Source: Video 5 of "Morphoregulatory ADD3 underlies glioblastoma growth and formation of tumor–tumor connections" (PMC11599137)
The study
The authors examine the shapes of human glioblastoma stem cells in culture and test what the actin-associated protein ADD3 (adducin-γ) does in them. They sort cells into four shape classes: nonpolar, flat polar, circular multipolar and elongated.

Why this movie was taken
It is part of live imaging that follows single cells over time, including in relation to cell division. The cells are Onda-11 glioblastoma stem cells, co-transfected with GFP and an ADD3-overexpressing plasmid; a separate movie shows the control. The starting cell is classed by the authors as nonpolar, which they define as having no protrusions. Green is GFP, which shows the shape of transfected cells; untransfected cells are not labelled. Single panel, point-scanning confocal, 20x objective, movies made as maximum projections of z-stacks (1 µm steps). Imaging began 48 h after transfection; the methods give 30–40 min between time points. The printed clock (hh:mm:ss) runs from 00:00:00 to 64:30:00. Scale bar 50 µm.

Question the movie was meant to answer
What shape does the cell have over time, and if it divides, what shapes do its daughters have?

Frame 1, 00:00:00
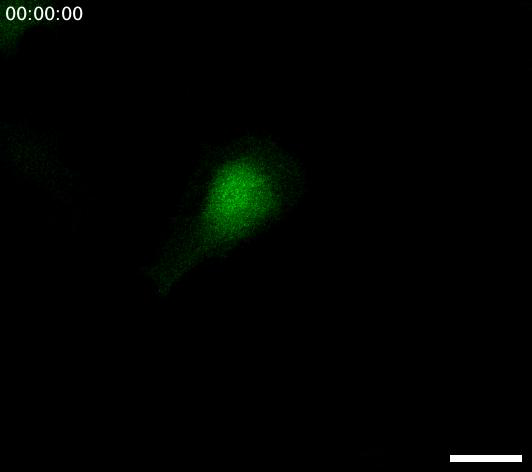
The cell is a human glioblastoma stem cell in interphase, spread on its substrate, and its shape is set by the balance between actin pushing at the edges, actomyosin pulling, adhesion and a membrane-supporting cortex. In other cells, adducins cap the fast-growing ends of actin filaments and recruit spectrin to them, stiffening that cortex, so extra ADD3 could plausibly change which protrusions form or persist. The experiment asks what shape an ADD3-overexpressing cell holds, and whether division, when cells usually round up and dismantle much of their adhesion, resets that shape or passes it to the daughters. GFP fills the cell and reports its outline and thickness; ADD3 itself is not seen, and its presence is inferred from co-transfection.

Two days after transfection, the cell is flattened and asymmetric, roughly 150 µm long. GFP is strongest in the thick central body, probably around and including the nucleus, and fades into a broad, thin lamella on one side. Opposite it, the body narrows into a faint tail with a slightly splayed, probably adherent end. The authors call this cell nonpolar, so they presumably do not count this taper as a protrusion, although it resembles a migrating cell's front and rear. One frame cannot show whether it is moving. Nothing suggests mitosis: the cell is neither rounded nor furrowed. Dimmer labelled neighbours lie nearby.

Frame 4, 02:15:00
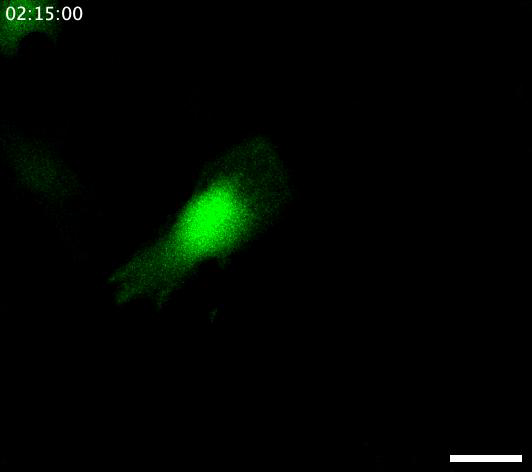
The cell is moving its body toward the narrow end, so my earlier suggestion that this end resembled a rear, with the broad lamella as the front, looks wrong. The thick, GFP-rich body, probably carrying the nucleus, has shifted about 25 µm in 2¼ hours, while the narrow end has advanced by a similar distance, widened and split into fingers. Actin polymerisation probably drives that edge outward as new adhesions hold it, and actomyosin, perhaps with microtubule motors, brings the nucleus forward.

The opposite lamella has retracted only slightly, so the cell is a little longer: its trailing side probably remains attached. A short spike on the flank and a separate fleck beyond it could belong to one process too thin to resolve.

GFP brightens here and in the neighbours, from continued expression or a change in focus or detection, which also makes thin edges easier to see. The cell shows no mitotic rounding, and one cell cannot tie this movement to ADD3.

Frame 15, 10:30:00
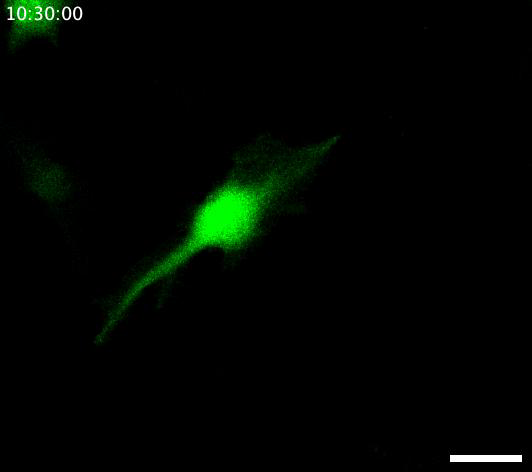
The cell has turned from a broad, flat shape into a spindle, drawing in its spread edges while its ends stay attached. The forward move I described did not last: the narrow front advanced until about 06:00, then its tip stayed put while the sheet behind it collapsed, mostly between 07:30 and 09:00, into one thin process. That process therefore formed largely by retraction between anchored points, probably as actomyosin pulled in weakly held membrane; microtubules may support the shaft. Around 09:00 the end was forked, and GFP-rich cytoplasm later favoured the other branch.

The opposite lamella drew out a pointed corner, bringing the length to about 220 µm, and the body drifted back roughly 15–20 µm, as if the two ends compete. Its compact, bright appearance probably reflects cytoplasm gathering there and thickening.

Protrusions now exist, so this is no longer the nonpolar state, and no division preceded the change. Whether ADD3 contributes cannot be judged here.

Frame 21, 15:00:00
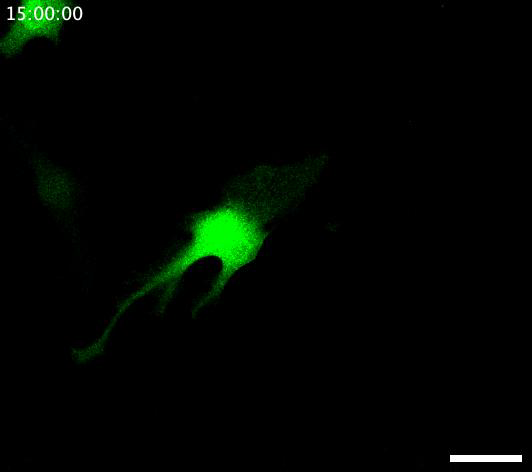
The cell has grown a second major process and resumed moving toward its branched side, so the backward drift I noted was temporary. The order fits front-led migration: from about 12:00 to 13:30 the long process's tip advanced nearly 20 µm, the body followed by about 15 µm between 12:45 and 14:15, and the opposite tip withdrew last by a similar distance. Overall length hardly changed. Probably new adhesions ahead bore the pull while those behind weakened; the rear also lost its narrow, GFP-rich spine and now spreads thin.

The new process began at 12:45 as a faint sheet beside the body and was about 40 µm long by 15:00. The smooth arch between it and the main shaft suggests contractile cortex under tension between anchored arms, with membrane extension and retraction both shaping the process.

Small GFP-excluding spots near the body were transient, possibly vacuoles or macropinosomes. The interphase cell is becoming multipolar without dividing.

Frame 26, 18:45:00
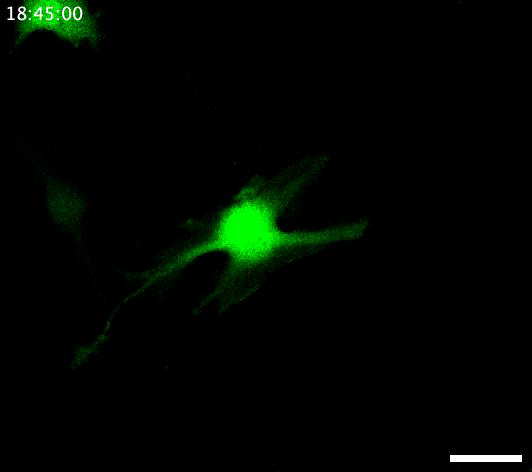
The cell has reversed its pull again by building a third major process on the flank facing away from the long one. By 15:45 this arm already reached about 55 µm where at 15:00 only an isolated faint fleck lay, so it probably extended fast, perhaps filling or thickening a pre-existing thin strand. The body then moved about 15 µm toward it, mostly by 16:30, and the arm's tip gained roughly another 15 µm. The front-led run toward the branched side that I described was therefore brief.

The older tips hardly moved and probably remain adherent. As the body left, the long process lost GFP-rich cytoplasm and its outer shaft became thread-like and beaded, consistent with stretching and draining, while the old lamella narrowed toward its anchored corner. A thin sheet spread beside the shorter process.

The body is compact and rounded, but its arms persist and no furrow appears, so this looks more like tension between anchors than mitotic rounding. The cell is now clearly multipolar without having divided.

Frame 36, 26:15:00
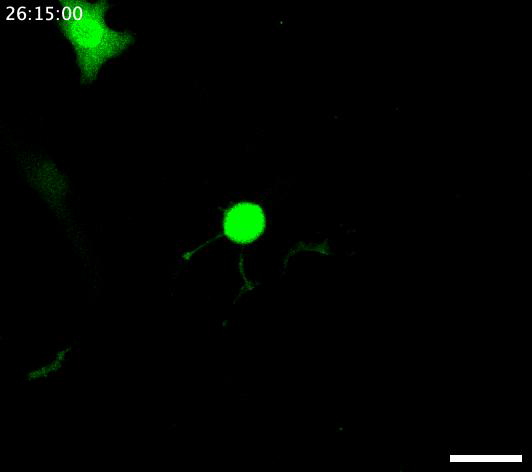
The cell has abandoned its arms and rounded up, most likely to enter mitosis. At 24:00 it was still multipolar, with a fourth arm that had condensed from the thin sheet by 20:15. By 24:45 the arms had collapsed into an angular body, and now it is a smooth sphere about 30 µm across. This abrupt change contrasts with the hours of tug-of-war before. In other cells, mitotic kinases dismantle adhesions while cortical actomyosin tension and osmotic pressure make a sphere. Dying or detaching cells also round, but the smooth outline and retained GFP favour mitosis. Chromosomes are unlabelled and no furrow is visible.

Thin, bulb-tipped strands remain along former arms, probably retraction fibres or drained processes still anchored to the substrate. Elsewhere such anchors help orient the spindle and guide respreading [PMC7614879].

The longest process lost its tip shortly before rounding. That tip crept about 25 µm outward while its thread dimmed, still faintly bridging the two at 22:30 but no longer detectable at 24:00. A GFP-filled piece remains, probably severed and resealed.

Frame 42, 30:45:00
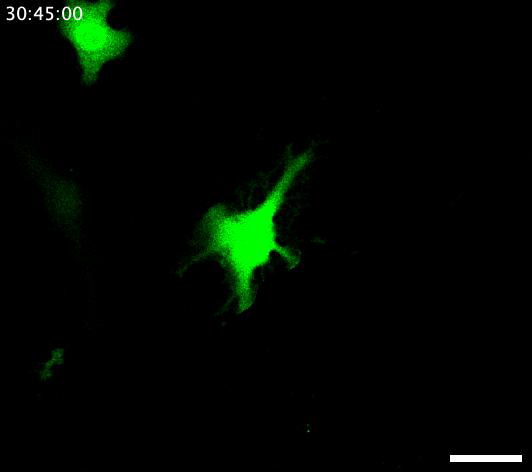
The cell was in mitosis, as its rounding suggested: it was still a sphere at 27:00 and by 27:45 had cleaved into two touching lobes, probably pinched by an actomyosin ring. The lobe nearer the bulb-tipped strand was already flattening along it.

By 28:30 the lobes had come together into one GFP-filled mass, and no boundary is visible since. Either two daughters lie pressed together or overlapping, hidden by saturated GFP in the projection, or the furrow regressed and left one binucleate cell. Without nuclear or membrane labels, the daughters' individual shapes cannot be judged yet.

The mass respread within about 45 minutes, partly along the old anchors, supporting their role as guides. Opposite, a broad new sheet narrowed by 30:00 into a process about 50 µm long, fringed by fine fibres probably left as it retracted. Several thin fingers gave way to one thicker arm. The combined outline is multipolar again, so rounding erased the arms only briefly. The severed fragment has shortened from about 38 to 28 µm while keeping its GFP, so it is contracting into a compact body rather than leaking or wasting away.

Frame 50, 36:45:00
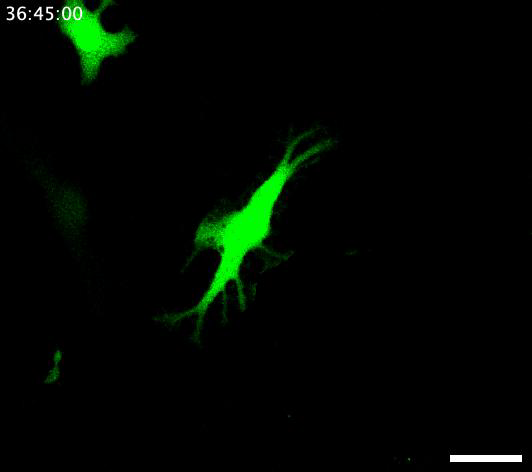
The cleaved mass is polarising along one axis, as opposing fronts stretch it from a compact body with several arms into a spindle. Until about 34:30 it mainly rearranged its ends: the upper process forked, and the thick opposite arm broke up into thin fingers, so that arm was not a lasting consolidation. Then one finger lengthened into a branched process by 36:00 while the fork reached outward, taking the span from roughly 135 to 165 µm. The thick body followed by 36:45, filling both shafts as the bulb-tipped side arm faded and drained. Protrusion probably came first and tension between the new adhesions reshaped the body.

The body now has a second bulge toward the fork. It could be a daughter's body sliding away from its sister, or a nucleus moving within one binucleate cell; with no visible boundary nine hours after cleavage, both remain possible.

GFP-excluding spots beside the flank lobe have lasted about three hours, probably vacuoles. The severed fragment persists as a beaded remnant.

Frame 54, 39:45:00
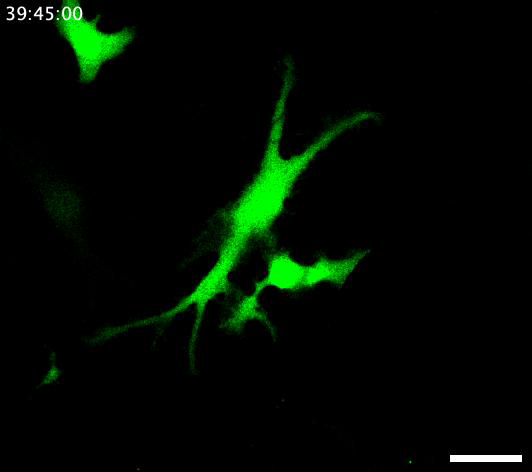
The division now appears to have produced two cells: a compact sister, about 115 µm from tip to tip, lies beside the elongated one, about 12 hours after cleavage. It was not distinguishable at 39:00, so it probably slid from over or beneath its sister in under 45 minutes. Its GFP-rich body and splayed foot lie where flank processes had been fraying, so some arms I assigned to one cell were probably the sister's. A binucleate outcome now looks unlikely, though an unrelated cell settling from above the imaged planes cannot be excluded.

The larger cell had begun lengthening earlier. One upper branch, newly sprouted by 37:30, advanced a steady 15 µm or so per frame, and the opposite arm surged about 25 µm between 38:15 and 39:00, bringing the span to roughly 260 µm. Its body dimmed and the flank lobe faded, consistent with cytoplasm redistributing and the overlap ending. Pulling by these fronts may have helped the sisters part. Both have protrusions, unlike the nonpolar starting cell.

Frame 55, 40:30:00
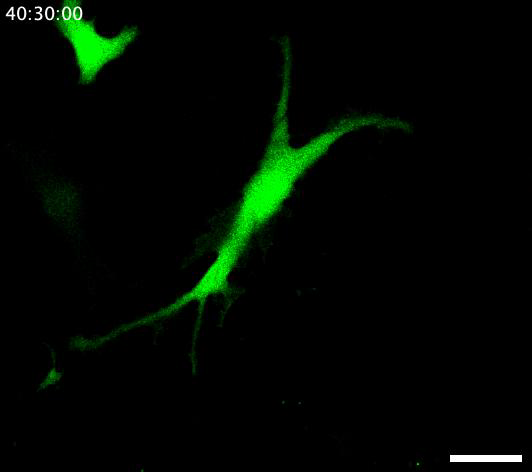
The compact cell has vanished within one frame interval, so it probably detached or ruptured and lost its GFP. Crawling out of view in 45 minutes would be far too fast, and the elongated cell's body shows no added bulge or brightness to suggest that it slid back. Only faint flecks remain where its body lay.

My identification of it as the sister is now less secure: either a daughter separated and was lost, or a loosely attached visitor touched down briefly. A binucleate outcome is therefore open again, although the flank lobe's earlier fading still favours a departing daughter.

The surviving cell keeps polarising. One upper branch advanced about 20 µm and the other about 15 µm, and the body followed them by roughly 10 µm. The opposite tip also extended outward by about 10 µm, so the cell is stretching to about 280 µm as well as migrating. Thin fibres below the shaft are probably retraction remnants still anchored there.

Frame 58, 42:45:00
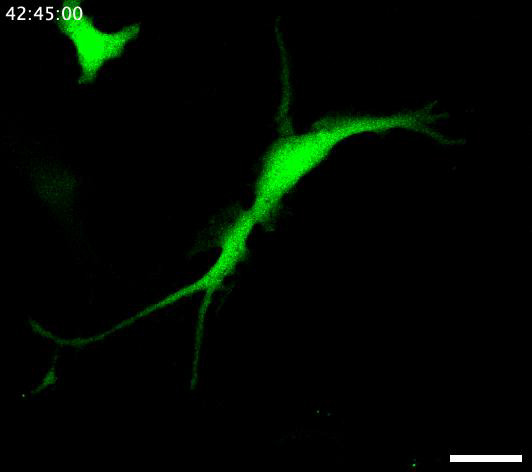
The cell is choosing one of its two upper branches as its front. Over about 2¼ hours the thick body moved roughly 25–30 µm into the rightward-curving branch, whose tip barely advanced before 41:15, then gained about 35 µm and fanned into fingers. The body made its largest step during that pause, so advance of the tip and the body alternates somewhat, as in two-stroke migration of some neurons and glioma cells. The competing branch lengthened but thinned and dimmed, as cytoplasm probably favoured the broader front.

The shaft behind the body has narrowed, perhaps from rear actomyosin contraction or simply tension. Yet the trailing tip extended another 30 µm or so, reaching past the severed fragment, whose thread now meets it in projection. The cell spans about 325 µm, so its rear is actively protruding as well as anchored.

One fibre below the shaft lengthened by about 10 µm and thickened, so it is a living process rather than the retraction remnant I suggested.

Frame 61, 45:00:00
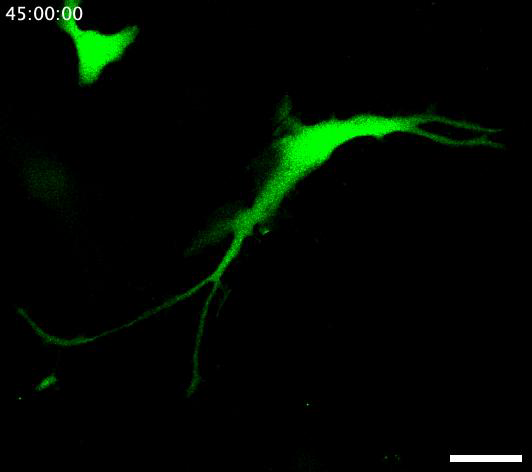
The cell has settled its choice of front by withdrawing the competing upper branch. That branch lost under 10 µm by 43:30, then about 45 µm in the next 90 minutes, widening as it shortened. This suggests its tip let go and the arm was reeled in by contraction, rather than simply thinning away.

The chosen front kept growing as two long fingers, its farthest tip gaining about 25 µm. The body barely moved before 43:30, then followed by about 25 µm, mostly after 44:15, while GFP-rich cytoplasm filled the leading shaft. Losing the opposing anchor probably let front traction, with contraction behind, bring the body forward.

The shaft behind it is draining and narrowing, with its fork dragged forward only slightly. The trailing tip gained roughly another 10 µm, then stalled around 44:15, so the rear remains anchored and the cell now spans about 350 µm. The thread between trailing arm and severed fragment has dimmed to a faint trace but is still detectable, so the two may still touch, although fusion cannot be judged. A tiny bright remnant marks where a flank ruffle withdrew.

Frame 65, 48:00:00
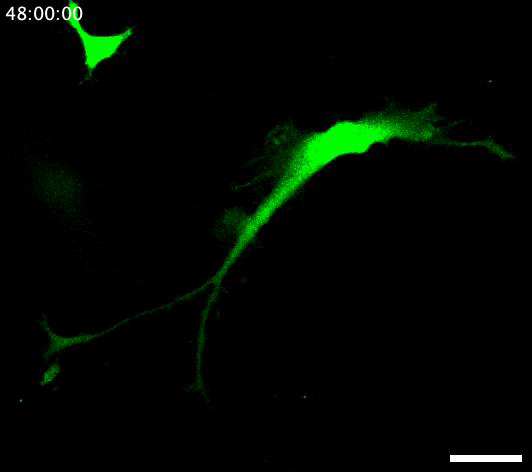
The cell has kept its chosen front but changed how it protrudes, from a pair of fingers to one long finger beside a broad sheet. The body first advanced about 20 µm by 46:30, while the upper finger shortened by a similar amount and the lower one gained roughly 10 µm, so resources probably favoured the lower. After a pause to 47:15, a thin fan filled in around short spikes ahead of the body within 45 minutes, and the body slipped back about 15 µm. Branched-actin growth between the spikes is the likely driver, and the recoil may mean that tension from the anchored rear briefly won. A neighbour sharpens in the same frame, so refocusing may exaggerate the fan.

The rear fork has not moved, but the trailing arm's hooked tip withdrew about 20 µm while a second prong grew toward the severed fragment: this end is rearranging, not just stalled. Fibres beside the body probably mark retracting membrane. The cell remains elongated, with no mitotic rounding.

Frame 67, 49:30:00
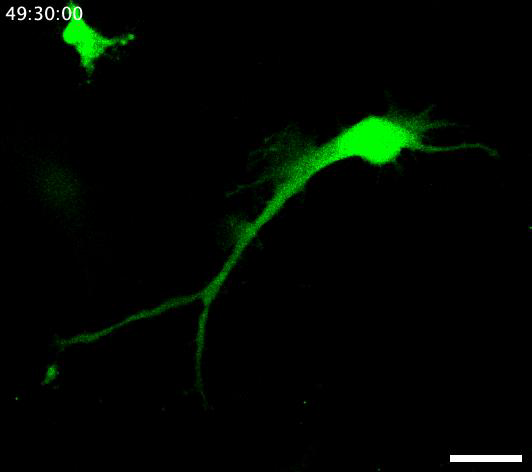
The cell has drawn its body back into the chosen front, so the recoil toward the rear was brief. The body advanced about 15 µm by 48:45 and only about 5 µm more afterwards, meanwhile gathering into a compact, rounded mass. The broad sheet collapsed as the body entered it, leaving separate spikes, and the long leading finger withdrew roughly 10 µm. This advance therefore relied less on new protrusion than on contraction toward existing front anchors.

The trailing arm's terminal prongs disappeared, including the one growing toward the severed fragment. Its GFP-filled swelling elongated and spread toward the fork, thickening the former thread, probably as cytoplasm was pulled inward from a loosening tip. The fork, stable until now, slid about 12 µm rearward, perhaps because the two arms shortened under tension or zipped together.

Withdrawal at both ends with a rounder body could precede mitosis, but the arms persist and no furrow appears, so contraction during migration explains it equally well.

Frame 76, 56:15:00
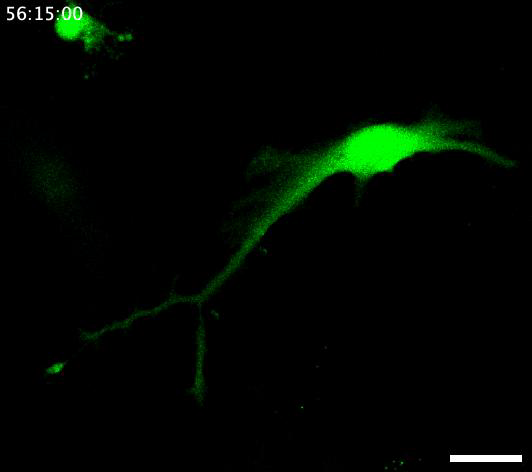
The cell has stopped travelling and is spreading between its anchors, so the rounding I raised as a possible prelude to mitosis led nowhere: after nearly seven hours the body has flattened into an oval, shifting by only about 5 µm.

The trailing arm gave way first, its tip withdrawing roughly 15 µm, mostly between 51:00 and 52:30, then holding. It now looks kinked, which suggests slackening, while its sister arm keeps a splayed, probably adherent foot on a thinner stem. The leading finger gained about 15 µm gradually and thickened, and the spikes beside it filled into a sheet by 54:00.

The shaft behind the body narrowed and drained until about 54:00, then refilled into a wide taper by 55:30, probably as contraction eased and cytoplasm flowed back. A short flank process, visible by 51:45, has persisted.

One neighbour has stayed rounded since about 51:00 beside dim, beaded remnants. It outlasts this cell's mitotic rounding, so it may be dying.

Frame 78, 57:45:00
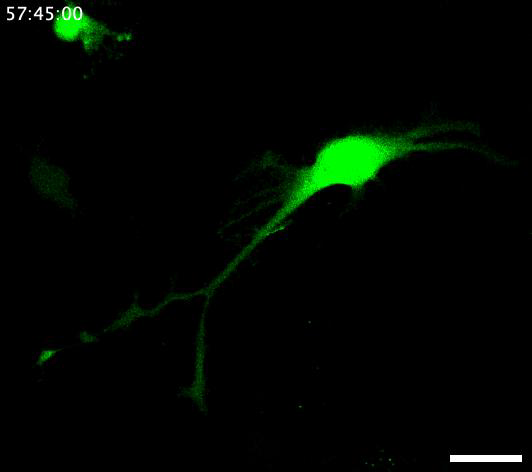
The cell has started travelling again, toward its former rear: the body moved back about 20 µm, roughly 10 by 57:00 and slightly more afterwards. The shaft had refilled before this, so cytoplasm may have flowed that way ahead of the body rather than simply relaxing, as I suggested. Both leading fingers kept their tips in place but thinned and dimmed as a cleft opened between them, so the front remains anchored while it drains.

The fork slid about 6 µm toward the body, fitting contraction along the shaft. After 57:00 the broad taper narrowed and its flanking sheet resolved into fine, probably retraction, fibres, though a neighbour sharpened too, so focus may add clarity.

GFP in the trailing arm gathered into a swelling nearer the fork, leaving a small bead at the arm's tip on a thinned link. The bead may be starting to pinch off, or cytoplasm may simply have drained inward past it. Beyond a faint gap lies the compact fragment severed before division, still GFP-filled, which shifted by about 9 µm in the last step. It may be tugged by the barely visible thread that joined it to this arm, or have let go of an anchor. The body is compact, but persisting arms argue against mitotic rounding so far.

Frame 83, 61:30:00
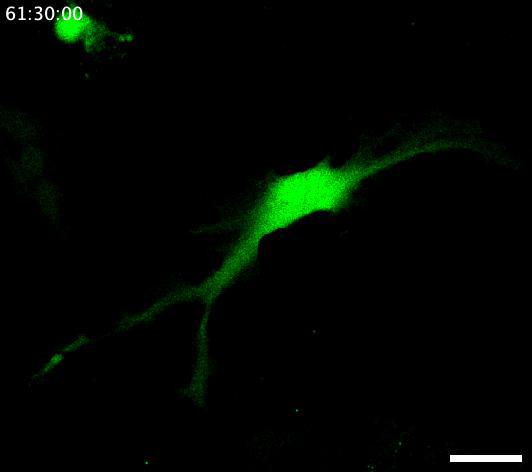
The cell has reversed fully, hauling its body about 40 µm toward its former rear. The return I reported at 57:45 stalled first: the body stayed near the front until 60:00, shifted about 8 µm by 60:45, then surged roughly 30 µm in the last 45 minutes. The shaft, thinnest around 59:15, refilled and widened before the surge, so cytoplasm again led the body, and contraction or release on the front side probably then drove the bulk through. The short flank process vanished with that step.

The fibres beside the taper thickened and filled into a sheet by 60:00, so they were not simply the retraction fibres I suggested; the body later moved in as that sheet shrank.

The fork and foot held, probably as the anchors for this pull. The front's farthest tip also stayed put while its arm dimmed, and the upper finger became diffuse. The bead at the trailing arm's tip lost its visible link to the arm at 60:45 and became joined to the old severed fragment by a bright strand; by 61:30 a faint thread spans the gap behind it again.

The body is now flatter and more angular, arguing against imminent mitosis. The rounded neighbour, unchanged for about ten hours, looks increasingly like a dying or dead cell.

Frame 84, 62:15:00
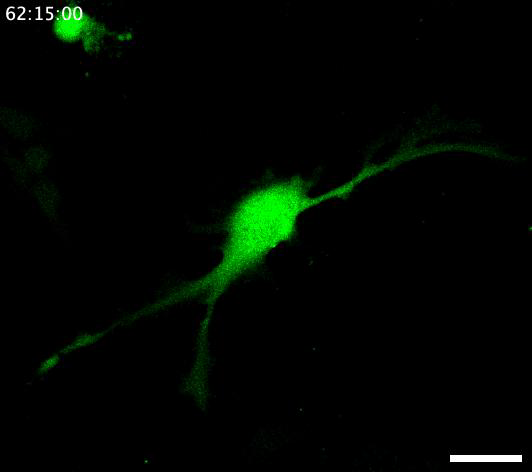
The cell is continuing its reversal at nearly the same speed, carrying its body another 30 µm or so toward the fork in 45 minutes. The new leading side filled first, and the bulk has now followed into it. The fork and splayed foot have held, so they probably still anchor the pull. On the side it left, the wide taper has collapsed into a thin shaft with small swellings while the far tip stays put, which suggests that cytoplasm drained, or was squeezed, out of an arm still attached at its end. Short spikes along the body's departing flank are probably retraction fibres, though active filopodia would look similar.

GFP now runs unbroken along the trailing arm, through the bead at its tip and, after a narrow dim waist, to the fragment severed before division. The bead was therefore probably not lost: its link was too thin to resolve and has refilled. Whether the arm has fused with the old fragment or only lies against it cannot be told from GFP alone.

The body is a smoother oval again, but with its arms retained, this resembles earlier migratory compaction more than mitotic rounding.

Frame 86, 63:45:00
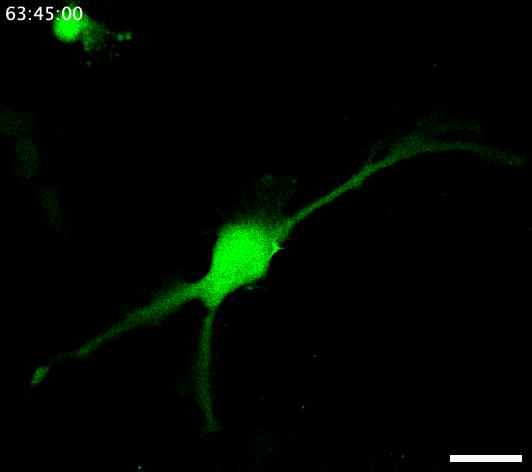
The cell is still hauling its body toward its new front, but at about half the earlier pace: roughly 15 µm in each 45-minute step, bringing the bulk to the fork. Both arms ahead are now active, so the splayed foot I described as a held anchor is also growing. Its tip gained about 15 µm, mostly by 63:00, while the foot narrowed. Cytoplasm swelled the other arm's shaft in the same step. Its link to the old severed fragment almost vanished as the fragment shifted about 10 µm outward, perhaps pushed by the filling arm or recoiling as a taut thread gave way. By 63:45 the arm has extended further and a thin thread reaches the fragment again, so this contact is dynamic rather than a stable part of the cell.

Behind, the old front keeps its far tip in place and its shaft lengthens as the body leaves, its swellings smoothing out as if under tension. A faint veil remains where the body stood, probably thin membrane slow to detach. The bright star-shaped spot on the flank may be a ruffle or retraction remnant.

The cell remains multipolar, with no mitotic rounding.

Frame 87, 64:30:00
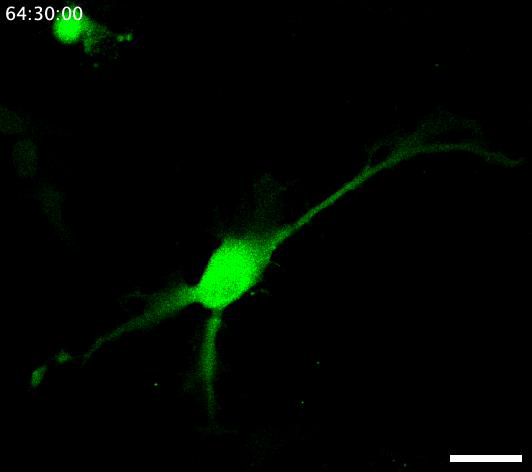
The cell has drawn its bulk into the fork, so the two arms ahead now spring directly from the body. The centre of the bulk moved about 15 µm again, but mostly because its back edge came forward while the leading edge barely moved, which fits contraction from behind more than new protrusion. The extension I reported in the foot has stopped: its tip holds but has thinned and dimmed, while GFP gathers nearer the body. The other arm's far shaft has thinned to a thread, with a new bead just short of the old severed fragment, which has hardly moved.

The old front keeps its far tip attached as its shaft narrows, and the veil still lingers. The star-shaped spot has gone, leaving a fine fibre, which favours a transient ruffle or retraction remnant.

Nearly 37 hours after cleavage, the cell is multipolar and no second division is visible. The starting shape was lost before mitosis, and one daughter's fate stays unresolved. A single cell cannot show what ADD3 contributes.

